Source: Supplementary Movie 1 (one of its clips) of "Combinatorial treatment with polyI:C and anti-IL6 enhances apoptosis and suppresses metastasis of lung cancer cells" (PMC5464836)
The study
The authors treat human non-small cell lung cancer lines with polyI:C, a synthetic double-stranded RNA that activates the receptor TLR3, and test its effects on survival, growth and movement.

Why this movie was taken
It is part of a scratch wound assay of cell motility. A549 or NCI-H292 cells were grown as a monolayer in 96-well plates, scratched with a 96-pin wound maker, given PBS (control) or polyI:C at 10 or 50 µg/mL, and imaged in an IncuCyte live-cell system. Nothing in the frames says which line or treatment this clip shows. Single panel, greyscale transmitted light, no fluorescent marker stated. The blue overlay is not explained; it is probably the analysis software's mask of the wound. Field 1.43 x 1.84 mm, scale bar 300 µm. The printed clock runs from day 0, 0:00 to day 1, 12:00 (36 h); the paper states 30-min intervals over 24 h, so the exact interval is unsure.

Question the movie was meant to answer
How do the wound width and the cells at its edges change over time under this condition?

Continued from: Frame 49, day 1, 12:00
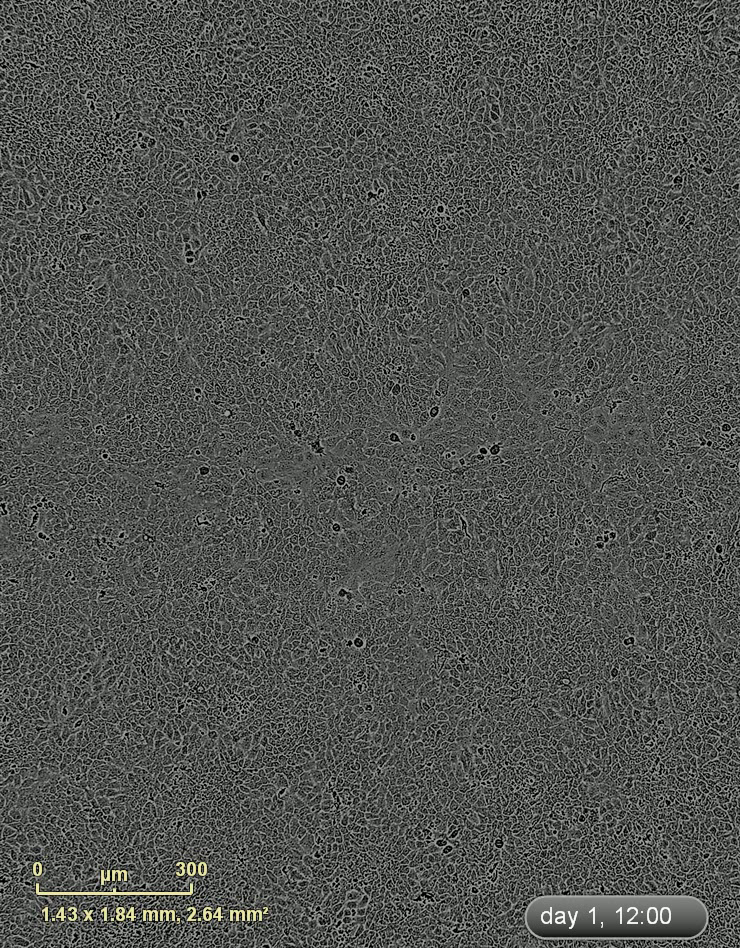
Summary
A scraped sheet of lung cancer epithelial cells closes its wound as two cohesive fronts. A free edge probably triggers spreading and actin-driven crawling, while junctions keep followers attached. Both fronts move by 0:45, without visible leader cells at the start, and half of the first 4.5 h advance comes by 1:30. Each front then slows to about 10 µm per hour around 6:00, recovers to about 14 between 9:00 and 13:30, and slows again to about 11 by 18:00, before the two touch.

First contacts form at about 21:45, and by 22:30 bridges divide the wound into pockets, which close largely as cells converge from their sides and from the facing sheet. At day 1, 0:00, unmasked margins show thin lamellae, direct support for crawling. The sheets have merged along nearly all the wound by day 1, 4:30, and the last clear opening is covered by about 6:45. Elongated seam cells then become less distinct and tighter packing returns unevenly by 12:00. Rounded cells thin out until about 14:00, become about three times denser by 18:00-19:00, then decline through day 1. Some clearly become pairs, so part of this wave is division. The sheet stays continuous, with no widespread death visible. Spreading, crawling and division cannot be separated quantitatively.

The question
The wound narrows from about 650 µm at 0:00 to 475 at 4:30, 375 at 9:00, 250 at 13:30, 145 at 18:00 and 70 at 22:30, then closes at about 31 h. Edge cells first form nearly straight fronts, then fingers and pockets, then bridges and a seam of elongated cells. The movie answers how width changes clearly until 22:30. It answers edge-cell behaviour only partly: the mask hides fine protrusions until day 1, 0:00, and is then absent, so later closure is judged from the unmasked cells.

Line, dose and control are not printed. Two companion clips in the same format help: one closes almost identically (77% by 18:00 in both, and closed by day 1, 9:00), while the other reaches only 54% by 18:00 and stays open at 36 h. The paper's legend says polyI:C slowed closure, so this clip is probably the control or a weakly affected well, but that is a guess. The mid-course lull and the wave of rounded cells appear in all three, so neither marks one condition.

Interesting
1. The base of the upper sheet's alcove advances only about 6 µm per hour while the cells around it close in faster. In canine kidney (MDCK) sheets, inward-curving edges move faster than flat ones, pulled by an actomyosin cable [PMC4510701]. A slow base suggests that crawling dominates here, or that the cable or local grip is weak. The lag is fairly certain, the mechanism is not. Live actin imaging, laser cuts at the margin and traction maps would separate these.

2. The lower margin retreats briefly where edge cells round up (18:00, 22:30) and is covered again within 45 min. At 18:00 a rounded cell beside the new cleft becomes a pair in the next frame. Division may therefore locally slow a front by releasing its grip. Only a few cases are seen; tracking labelled nuclei, with mitosis blocked, would test it.

3. Cells lie along the seam at day 1, 4:30, then lose that order. They may turn on contact and later exchange neighbours. The alignment is clear, the cause a guess. Tracking labelled cells with E-cadherin imaging, with or without its depletion, would test it.

4. A broad, flat patch behind the lower front persists into day 1. A similar area lies farther back at 0:00, and following local texture backward leads to within about 35 µm of it, so it may be a pre-existing group of larger cells carried forward, not cells stretched by migration. The tracking is weak, so confidence is modest. Nuclear tracking from before the scratch, with DNA-content measurement, would tell.

